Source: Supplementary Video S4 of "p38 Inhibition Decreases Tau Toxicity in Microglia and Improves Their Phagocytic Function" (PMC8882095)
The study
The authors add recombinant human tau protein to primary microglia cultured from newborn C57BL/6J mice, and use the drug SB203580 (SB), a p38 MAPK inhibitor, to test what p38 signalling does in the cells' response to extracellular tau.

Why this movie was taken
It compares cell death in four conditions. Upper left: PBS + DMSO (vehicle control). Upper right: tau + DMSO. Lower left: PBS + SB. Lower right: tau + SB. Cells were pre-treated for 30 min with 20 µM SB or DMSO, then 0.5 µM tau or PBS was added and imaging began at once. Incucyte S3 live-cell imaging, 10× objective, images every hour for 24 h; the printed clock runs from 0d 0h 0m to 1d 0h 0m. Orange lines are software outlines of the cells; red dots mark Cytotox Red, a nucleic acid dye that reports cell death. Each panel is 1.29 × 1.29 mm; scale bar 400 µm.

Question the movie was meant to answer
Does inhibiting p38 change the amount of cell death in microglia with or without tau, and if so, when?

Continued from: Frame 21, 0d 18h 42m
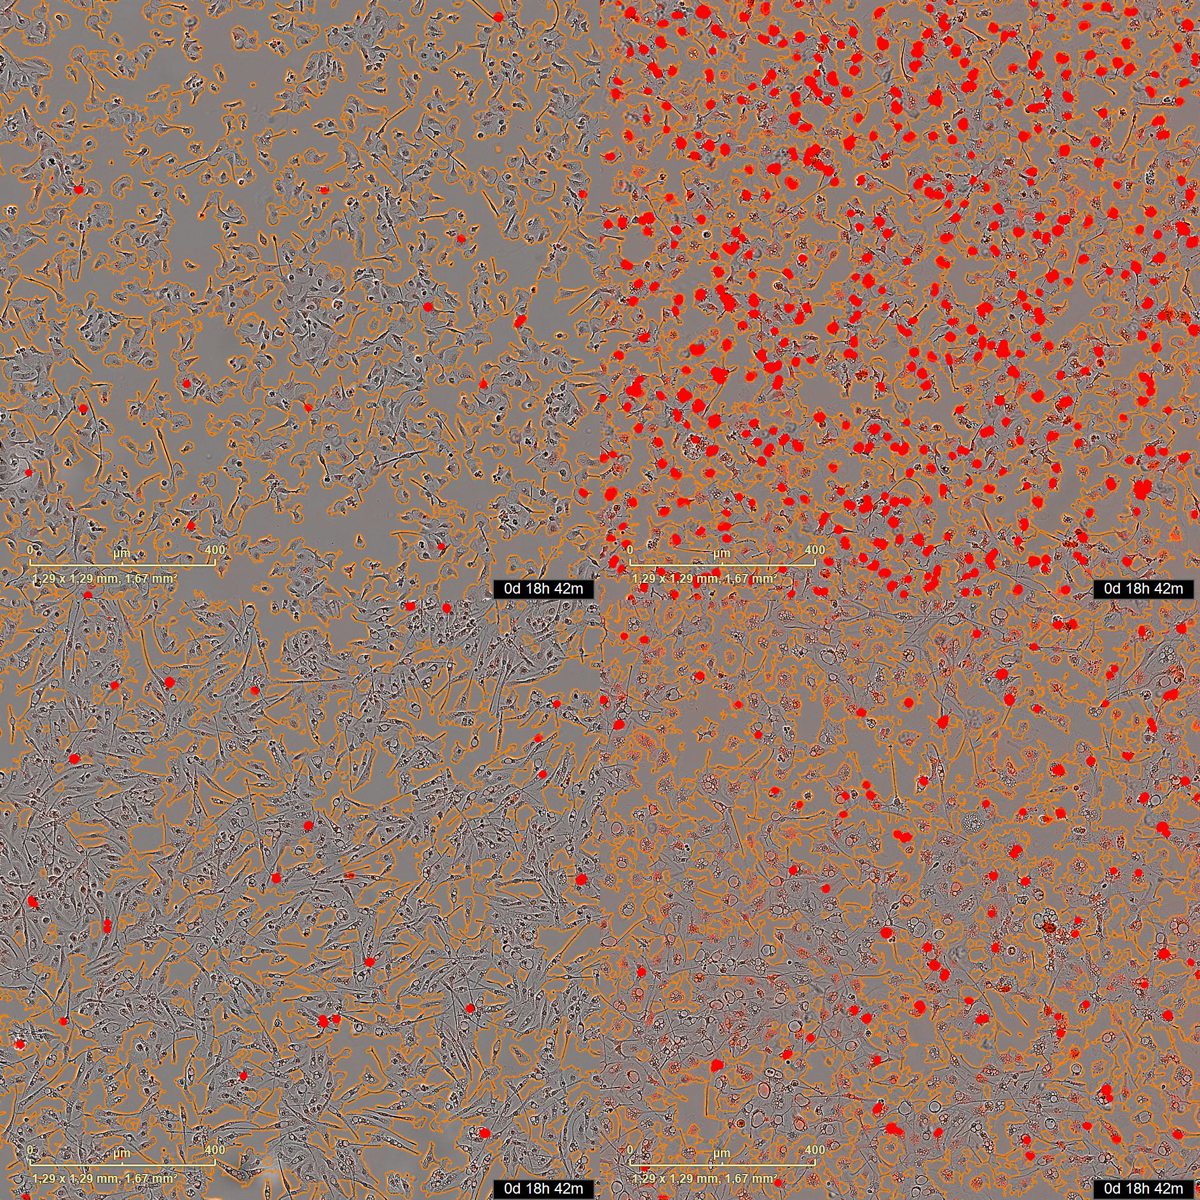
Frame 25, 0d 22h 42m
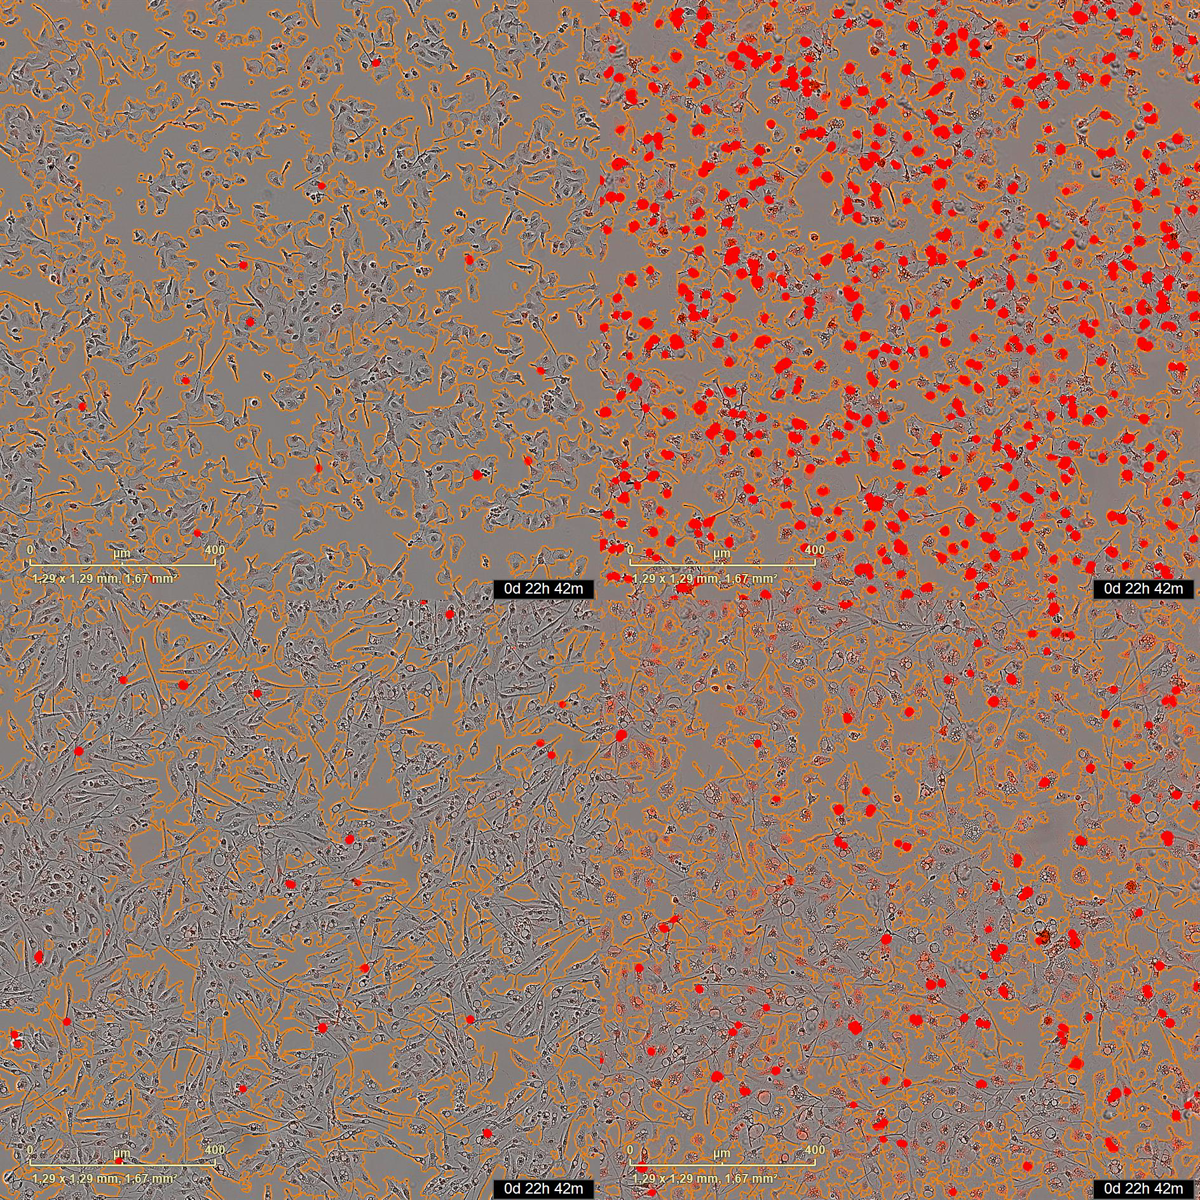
Tau-exposed microglia with working p38 have reached a standoff: most deaths are behind them, yet corpses are not being cleared. In tau + DMSO, dye-positive cells stay a little above four hundred, with no lasting hourly rise or fall. Living cells remain between them, many compact or gathered in clumps and carrying faint dye granules, and bare substrate has widened as the living layer shrinks. These survivors may take up debris but seem unable to reduce the backlog, although slow new deaths could replace any corpses removed.

Tau + SB cells stay near ninety dye-positive cells, and large vacuoles persist in many survivors without mass lysis. Protection has now lasted about fifteen hours beyond the start of the tau-only wave, so a brief delay is unlikely, though later death remains possible. Both PBS wells stay low, at roughly one to two dozen. In these fields, then, SB limits tau-induced death after about 7 h without noticeably changing basal death; attributing this to p38 itself needs a structurally different inhibitor or genetic loss.

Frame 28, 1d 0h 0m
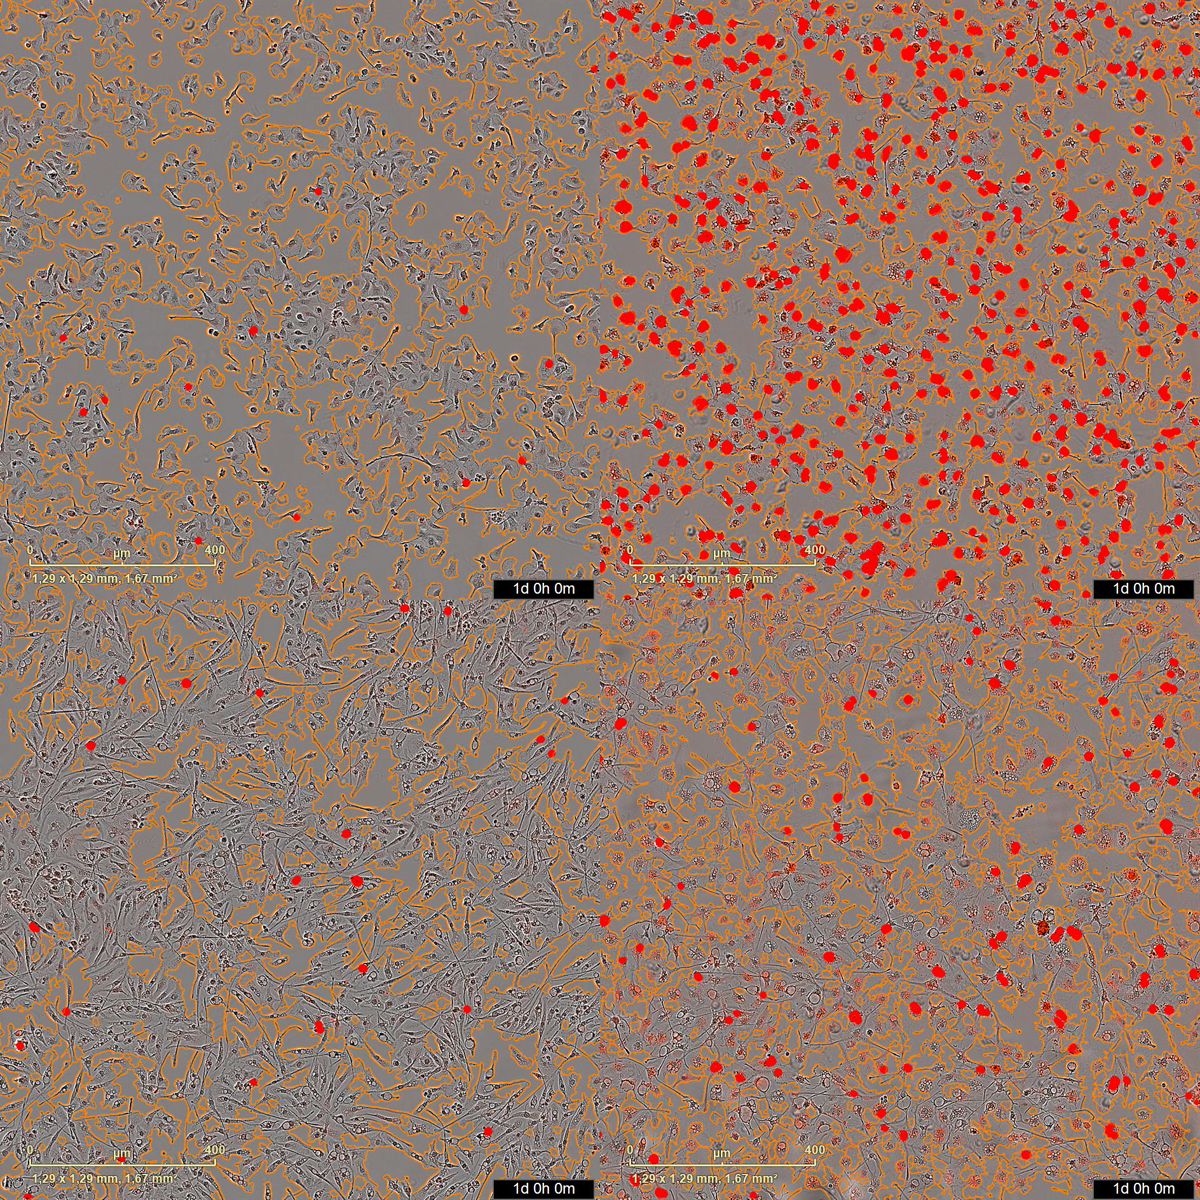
Microglia in all four conditions end the day in the states they had already reached, with no new wave of death. In tau + DMSO, dye-positive cells stay at about four hundred, with differences between frames no larger than the flicker. Many survivors there are compact and vacuolated with faint dye granules, resembling the tau + SB cells, although their vacuoles are generally smaller. Vacuoles are also plentiful in PBS + SB, so they mark both drug exposure and, on a smaller scale, tau exposure, and cells carrying them can stay alive. In the tau wells they may hold stored tau and debris in cells that tolerate the load, or signal a slower injury.

Tau + SB cells remain near ninety dye-positive, and both PBS wells near one to two dozen, with PBS + SB cells still elongated and almost confluent. SB thus leaves basal death almost unchanged but holds back most of the tau-induced death from about 7 h to the end. p38 probably acts between tau sensing or uptake and lysis; these single fields cannot show which step, whether p38 is the drug's only relevant target, or whether the spared cells function normally.

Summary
Microglia take up extracellular material and can turn the resulting stress into inflammatory or death signals, partly through p38. Here, tau kills them only after a delay. In tau + DMSO, cells first flatten into a thin layer, with few deaths until nearly 6 h. Dye-positive deaths then begin a scattered, well-wide climb, from about sixty at 7 h 42 min to just over two hundred at 11 h 42 min and three hundred and forty at 14 h 42 min. The rise slows and levels off a little above four hundred by about 19 h, probably because vulnerable cells are used up, though corpse loss or clumping could hide later deaths.

With SB, tau-treated cells fill with large vacuoles over the first hours. Some die early, at 3 to 8 h; the count then rises slowly to the mid-eighties by 14 h 42 min and stays near ninety, and most vacuolated cells keep excluding the dye. PBS + SB cells also vacuolate, more slowly and without extra deaths. Cells in PBS, with or without SB, show falling dye-positive counts. The likely picture is that p38 helps carry tau stress toward membrane failure, at a step this movie cannot identify.

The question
Yes, with tau; no increase or clear protection is visible without it. SB strongly reduces tau-induced death, but not from the start: at 3 h 42 min, tau + SB has about two dozen dead cells against five in tau + DMSO. The curves cross between 6 h 42 min and 7 h 42 min (about sixty without SB, forty with it) and then diverge: about 340 versus 86 at 14 h 42 min, and about 400 versus 90 at 24 h. PBS + DMSO falls from about forty to a dozen, and PBS + SB from about thirty to two dozen.

The movie answers clearly for SB in these fields, but only partly for p38. There is one field per condition, starting densities differ, touching corpses merge, and SB203580 has other targets. Both tau wells also start with fewer dye-positive cells than the PBS wells, so tau may mask some early deaths; this does not affect the later comparison between the two tau wells.

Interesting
PBS + SB cells become long, aligned and nearly confluent by 24 h, while PBS + DMSO cells stay patchy. SB may promote spreading or division, or favour contaminating glia. The change is clear; its cause is uncertain. Test with EdU, IBA1 and GFAP staining, and a second p38 inhibitor.

Vacuoles form in both SB wells but not in PBS + DMSO, so the drug causes them and tau accelerates them. In other cells SB203580 swells late endosomes and lysosomes by inhibiting both p38 and the lipid kinase PIKfyve, with little death over 24 h (PMC10803372), and structurally different p38 inhibitors do not cause vacuoles (PMC3154272). SB could therefore protect partly by changing what happens to engulfed tau. In the companion movie, blocking engulfment with cytochalasin D also leaves far fewer dead cells under tau, which fits a route through uptake. I am confident of the vacuoles and their link to SB, not of their part in protection. Test with BIRB-796, p38α knockout cells, a selective PIKfyve inhibitor, labelled tau and LAMP1.

Dead cells dwindle in PBS wells but accumulate under tau + DMSO, where survivors carry faint dye granules. Clearance may be overwhelmed or impaired; detachment could also explain the PBS decline. My confidence in a phagocytic defect is low. Test by adding labelled apoptotic cells or beads to surviving microglia at equal density.

